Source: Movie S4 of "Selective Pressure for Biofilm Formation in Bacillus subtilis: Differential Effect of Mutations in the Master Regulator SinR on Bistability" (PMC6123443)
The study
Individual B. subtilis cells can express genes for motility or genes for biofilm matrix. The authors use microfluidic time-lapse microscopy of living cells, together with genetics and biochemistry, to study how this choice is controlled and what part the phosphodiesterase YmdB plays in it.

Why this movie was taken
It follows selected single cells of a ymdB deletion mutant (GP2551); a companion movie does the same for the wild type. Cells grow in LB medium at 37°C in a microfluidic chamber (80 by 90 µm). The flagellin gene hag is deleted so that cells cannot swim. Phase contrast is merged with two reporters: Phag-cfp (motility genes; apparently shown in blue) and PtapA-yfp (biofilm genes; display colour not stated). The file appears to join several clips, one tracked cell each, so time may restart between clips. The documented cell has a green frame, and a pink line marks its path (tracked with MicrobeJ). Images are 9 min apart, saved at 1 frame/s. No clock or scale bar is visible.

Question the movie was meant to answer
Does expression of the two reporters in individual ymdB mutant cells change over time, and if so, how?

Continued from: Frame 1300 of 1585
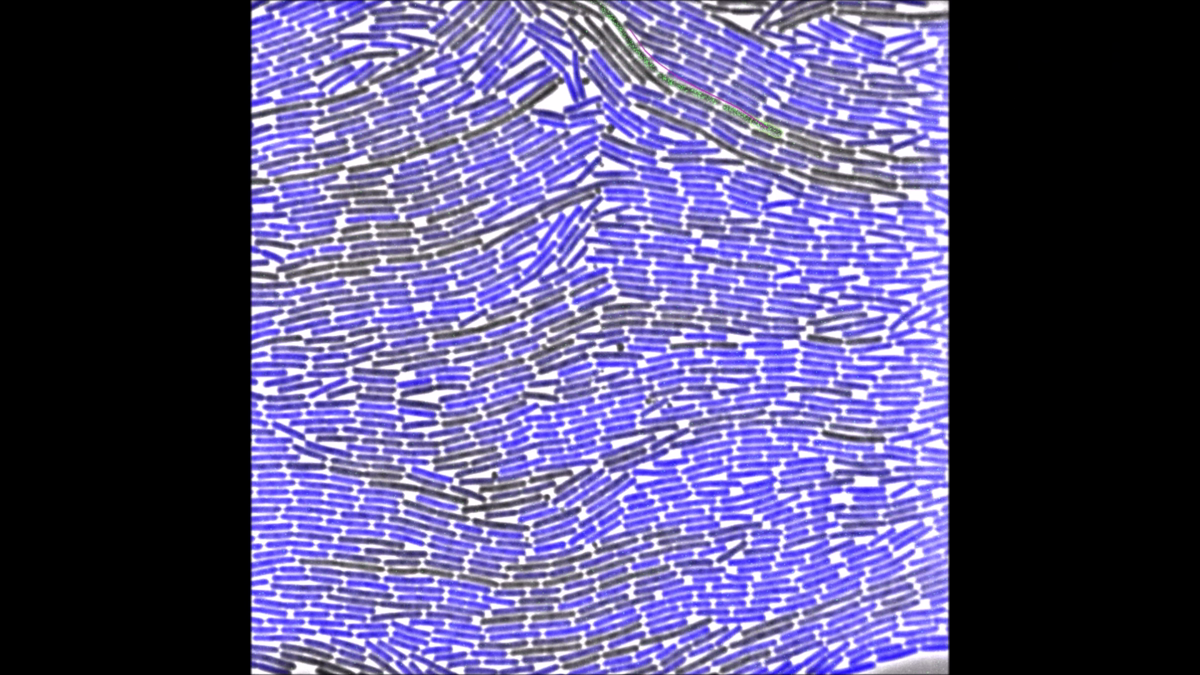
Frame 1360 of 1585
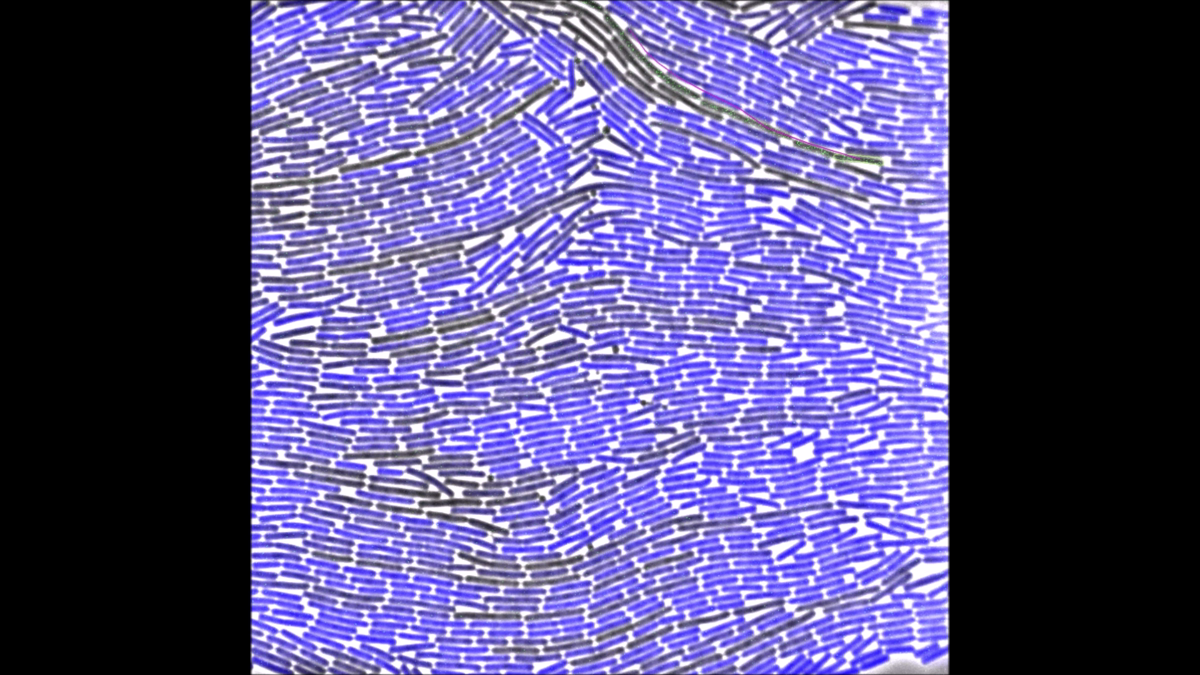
The motility programme is reaching more of the lineages that had been silent, while the tracked lineage stays without it. Over two new images (about 18 min), many rods of the dark left-centre stack, and others in the dark bands at the lower centre and right of centre, become weakly to moderately Phag-cfp positive. Some dark rods are also pushed out of view. Because the positive cells keep growing, *hag* output must be exceeding dilution there, probably through rising SigD activity. Single dark files in the left bundle extend without brightening, so lineage history still matters.

The tracked file keeps being pushed toward the right margin, and its PtapA-yfp is reduced to a thin, broken trace along the rods, about half of what it was. The trace still lies within this file alone and above the level of other dark cells, so it is YFP inherited from the earlier matrix episode, shared among ever more descendants. The file gains no Phag-cfp, so both promoters are probably off or nearly off here.

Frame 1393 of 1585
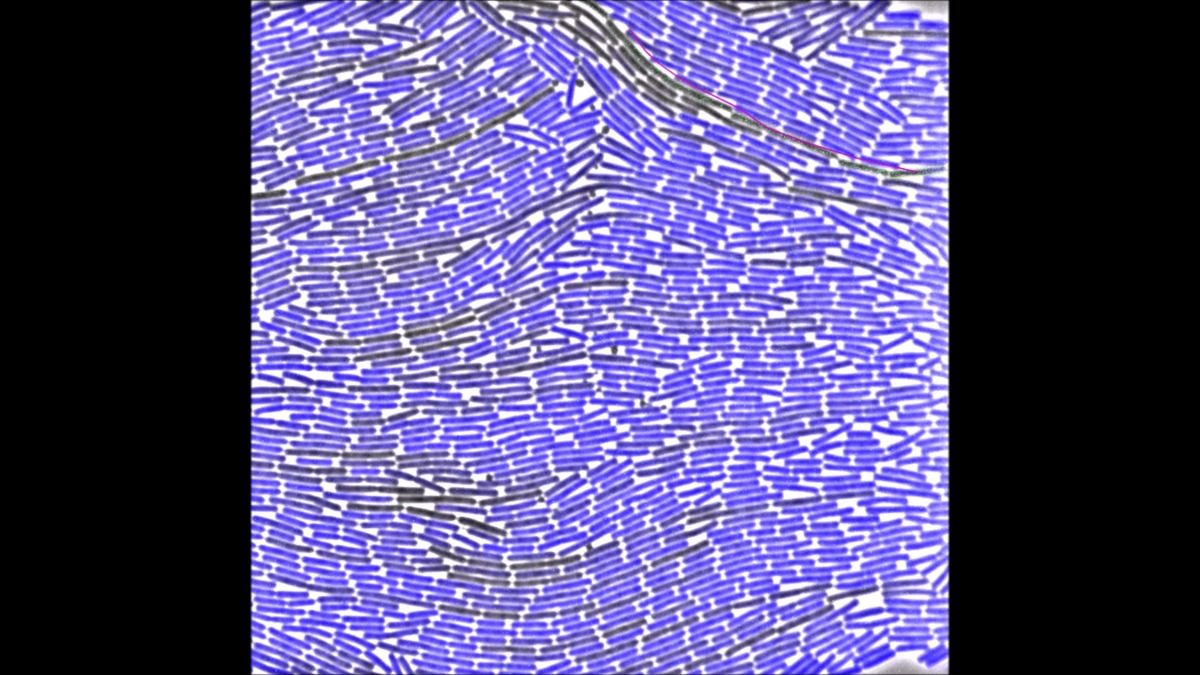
The motility programme gains more ground, while the tracked lineage grows on with neither programme clearly active. In the one new image (about 9 min), many rods of the left-hand bundle and several in the lower-centre bands become modestly brighter for Phag-cfp as they lengthen and slide outward. Their *hag* output is therefore probably exceeding dilution again. Dark rods at the left margin are harder to find, through activation or loss from view, which one step cannot separate.

The long single file in that bundle and the dark bundle at the upper junction extend without lighting up between positive neighbours. They share medium and crowding with those neighbours, so low SigD activity is probably inherited along each lineage.

The tracked file's leading end has now reached the right margin. Its PtapA-yfp is a last trace, barely above that of other dark cells, and it gains no Phag-cfp. This lineage has thus passed through one matrix episode and back to silence; leaving matrix has not led to motility while in view.

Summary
In *B. subtilis*, SigD drives motility genes, while SlrR, by binding SinR, frees matrix genes and helps repress motility. All five clips show one *ymdB* mutant colony, so they can be put on one clock that starts at frame 1: frames 1–432 cover 0–126 min, 433–606 cover 135–189 min, 607–1086 rewind to 108–252 min, 1087–1395 cover 288–387 min, and a last clip (1396–1585) replays about 171–234 min.

A mostly silent microcolony more than doubled in about 54 min and gained Phag-cfp lineage by lineage. The positive share of cell area rose from almost none at 0 min to about a tenth at 54 min, over 40% at 135 min and over 90% at 387 min. Single lineages rose and fell against this trend, as SigD pulses and growth dilution would produce. PtapA-yfp appeared in only about five lineages: a rod pair (496–556, replayed 754–817), a faint upper left rod (556–634), a Phag-cfp-positive rod (874–1035, replayed in the last clip), a weak dark file (1035–1120) and a dark lineage at the upper junction (1087–1393).

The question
Yes, expression of both reporters changes over time in individual cells, and the documented cells show how. One turns on motility and keeps it (91–432). One, strongly motile at first, loses Phag-cfp from about 754 and is nearly silent by 1054, with no matrix expression. A dark pair turns on matrix (496–604). A dark lineage turns matrix on (1087–1150), then loses it over about 72 min, mostly as growth would dilute stable YFP, and stays silent (1150–1393). One lineage expresses both at once (874–1035). I saw no switch straight from one programme to the other.

Earlier population work described *ymdB* mutants as expressing only motility genes [PMC4879592]; here single cells also fall silent or, rarely, enter matrix. In the companion wild-type movie, visible PtapA-yfp occupies roughly 20–38% of cell area once the chamber is full, against at most about 0.4% here. Display scaling may differ, but matrix entry is clearly much rarer without YmdB. Few lineages, stable reporters and cells leaving view prevent firm switching rates.

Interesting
1. One lineage held Phag-cfp and PtapA-yfp together while lengthening by about 70% in 27 min (904–994) without visible CFP dilution. Mutual exclusion may be incomplete without YmdB, or SlrR may rise enough to free *tapA* but not to repress *hag*. I am fairly sure of the overlap, because other matrix-positive lineages show no CFP, but the display is close to saturation. Raw intensities, destabilised reporters and an SlrR fusion would test it.

2. The cell that left motility (754–1054) and the lineage that left matrix (1150–1393) both ended with neither reporter. A silent state may be the usual stop between programmes, or the observation may be too short to see the next switch. My confidence is moderate with two lineages. Longer tracking in a mother-machine device would tell.

3. Silent cells often form long end-to-end files beside motility-positive ones (1150, 1393). SigD also drives autolysins that separate cells [PMC13277317], so low SigD may keep them chained. Positive cells also lie end to end, and silent rods are only slightly longer, so my confidence is low. Membrane staining with a *lytF* reporter, or forced SigD expression, would test it.

